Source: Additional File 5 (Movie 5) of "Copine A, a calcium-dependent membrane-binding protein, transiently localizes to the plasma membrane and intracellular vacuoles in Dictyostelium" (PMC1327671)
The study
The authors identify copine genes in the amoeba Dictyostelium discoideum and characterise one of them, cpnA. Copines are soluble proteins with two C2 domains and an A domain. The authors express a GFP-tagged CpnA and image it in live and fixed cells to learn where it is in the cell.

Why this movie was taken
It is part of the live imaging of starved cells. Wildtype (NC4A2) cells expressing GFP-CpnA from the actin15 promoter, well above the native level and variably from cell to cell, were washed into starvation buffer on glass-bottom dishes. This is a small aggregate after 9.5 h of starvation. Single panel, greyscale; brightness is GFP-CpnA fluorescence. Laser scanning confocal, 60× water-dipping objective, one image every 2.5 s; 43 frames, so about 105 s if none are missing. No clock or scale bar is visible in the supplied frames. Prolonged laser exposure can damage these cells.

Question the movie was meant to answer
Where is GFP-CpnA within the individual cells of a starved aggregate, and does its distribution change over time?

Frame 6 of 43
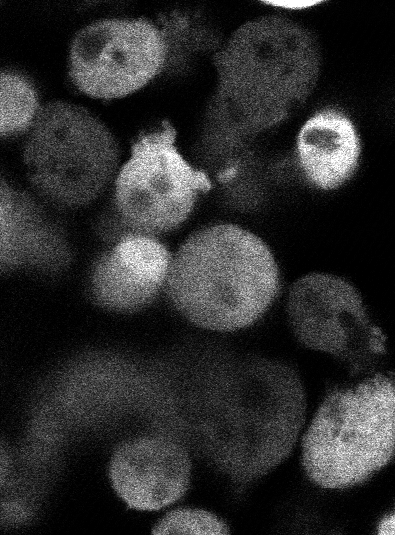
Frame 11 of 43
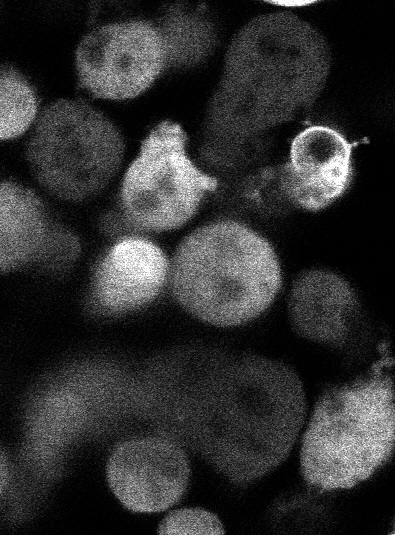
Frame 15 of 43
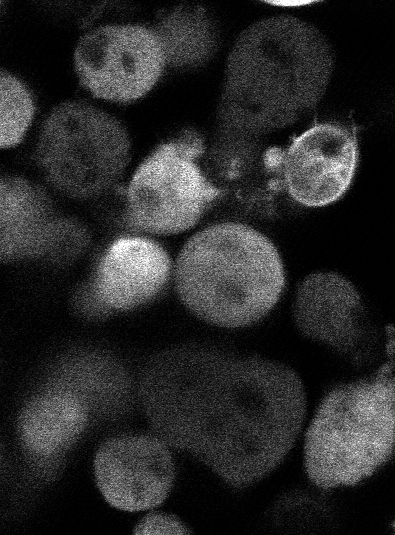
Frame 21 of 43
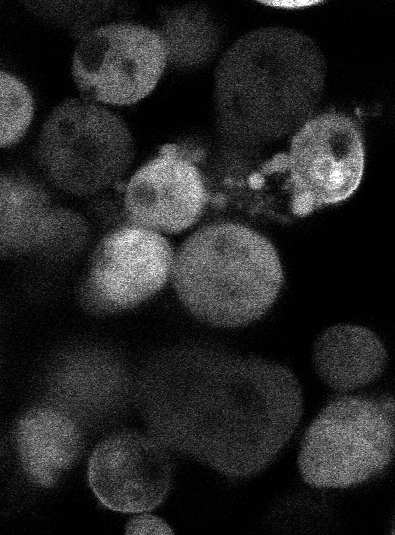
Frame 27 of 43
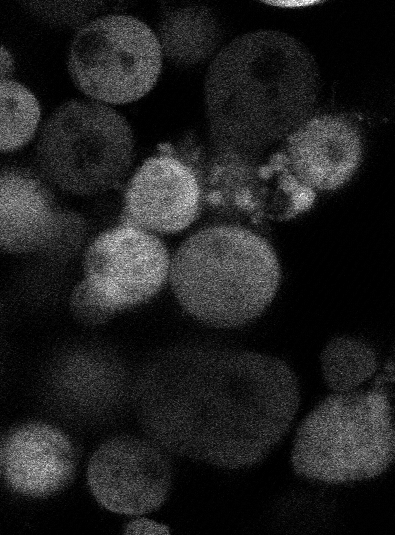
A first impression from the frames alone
CpnA moves reversibly from cytosol to membranes in single cells, one at a time, while touching neighbours stay cytosolic. Seen: GFP-CpnA starts diffuse. Rims appear at about frame 4 (weak), 8, 18 and 32, while the cytosol dims, and they later fade back to diffuse. Rims appear within one or two frames and adjacent cells show none. Established: C2 domains can bind membrane lipids when calcium rises, and aggregating cells usually share cAMP and calcium waves. Inference: each cell has its own trigger, such as a spontaneous calcium transient, a contact or local stress, rather than one wave through the aggregate.

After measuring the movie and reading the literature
A calcium-binding protein briefly jumps to membranes
In a clump of starving amoebae, the calcium-binding protein CpnA clearly moved from the cell fluid onto membranes in three of the seven cells measured, at different times, and came off again; the source paper already reports this and shows one of these cells, and what triggers it was not tested.

What cannot be tested comes first: this movie has no calcium reporter, no dye for membrane damage, no second laser dose and one focal plane. The trigger is therefore open.

What is seen: of seven cells tracked, three show GFP-CpnA leaving the cytosol for the cell edge and internal membranes and coming back. The right cell does so in frames 8-21, the lower-left in frames 18-21 and the upper-left in frames 32-37, with rim ratios peaking at 1.40, 1.54 and 1.84 against 0.9-1.0 before. The bright left cell shows a one-frame partial rim (1.05), too weak to count as a full event. Three neighbours show none. Two events overlap for four frames, so 'one at a time' is slightly too strong, and 'four cells' is three clear and one weak. Outlines of the upper-left and lower-left cells barely change, which argues against a focus shift there; for the moving right cell this is less secure.

Two of two other starved-cell movies opened show reversible rims, and S4 shows them out of step between cells. Burst cells keep their rims, and show none with EGTA or with GFP alone. With the ionophore experiments of a later paper, this makes calcium the likely immediate cause, by inference.

All of this is in the source paper. It says cells in small aggregates do this at different times, cites this movie, and Fig 4C matches the upper-left cell frame for frame by eye. It proposes fast calcium waves, doubts cAMP, and names laser stress as an alternative. Later work does find a very weak cAMP response of CpnA.

I also followed up one lead: cells look dimmer after the event. Raw ratios to control cells are 0.79, 0.80 and 0.64, outside the control range. But two of these cells were dimming before their rims. After correcting for that trend, the upper-left cell falls within the control range, the right cell is uninformative, and only the lower-left stands out (0.73; control 5th percentile 0.82, minimum 0.67). No flash of released GFP was found beside the lower-left or right cells, and the slow rise beside the upper-left began before its rim. In S2, one of two events was followed by a lasting fall. A leak that reseals, known from laser wounds in this amoeba, is thus possible but poorly supported.

Verdict: a real and repeatable observation, three clear cells of seven, already reported with its caveats. Unsynchronised timing within this plane is shown; independent triggers are inferred and untested. Low interest.

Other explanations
1. Brief membrane leak and reseal (a form of laser stress), about 12-15%. For: lower brightness after all three events in raw ratios; LL still stands out after trend correction; UL loses its dark internal regions by frame 43; S2 core falls from about 101-106 to 78-83 after its second event. Against: UL falls inside the null after trend correction and R is uninformative; no released-GFP flash beside LL or R, and beside UL a slow rise that begins before the rim; S2's first event shows no loss (97.7, 67.0, then 101.2); S4 lower-right falls only slightly, S4 upper-right confounded. 
2. Shared cAMP wave, about 5%: staggered onsets and silent neighbours go against it. Added cAMP did nothing in the 2005 paper, but a later paper sees an 'extremely subtle' CpnA response, so a weak wave response could be missed. 
3. Focus change as the cause of the rims, under 5% for UL and LL (outline radius 45 to 47 and 40 to 43 px). Not well excluded for R, which moves and changes size, nor as a cause of dimming. 
4. Full lysis as in S6, under 5%: here the rims vanish and diffuse signal remains; in S6 rims persist and sampled cells drop to about half or less. 
5. Contact trigger: no evidence found; not tested by a contact measurement.

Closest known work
Nearest: PMC1327671 (source, opened): same observation, same movie, one of the same cells, same main rivals; only the numbers are added here. PMC6048903 (opened): GFP-CpnA goes to the membrane about 7-9 s after cAMP for about 15 s, weakly; ionophore also drives it; differs in global stimulation. PMC5964096 (opened at passages): laser wounds give a brief calcium rise and close within seconds; annexin C1-GFP covers the whole membrane in ruptured cells; differs in deliberate wounding and protein. PMC9300675 (opened at passages): calcium waves and bursts in multicellular stages; no copine. PMC4197445, PMC7226253: abstracts only.

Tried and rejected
First watershed segmentation failed, replaced by polar tracking. My first version treated the lasting dimming as an event effect and favoured laser leak; a pre-trend test and an extracellular-signal test did not support that in 2 of 3 cells, so it was lowered. The extracellular test is weak: no positive control, and fast dilution between 2.5 s frames could hide a leak. Repeated or spliced frames: none. L-bright as a full event: rejected as too weak.

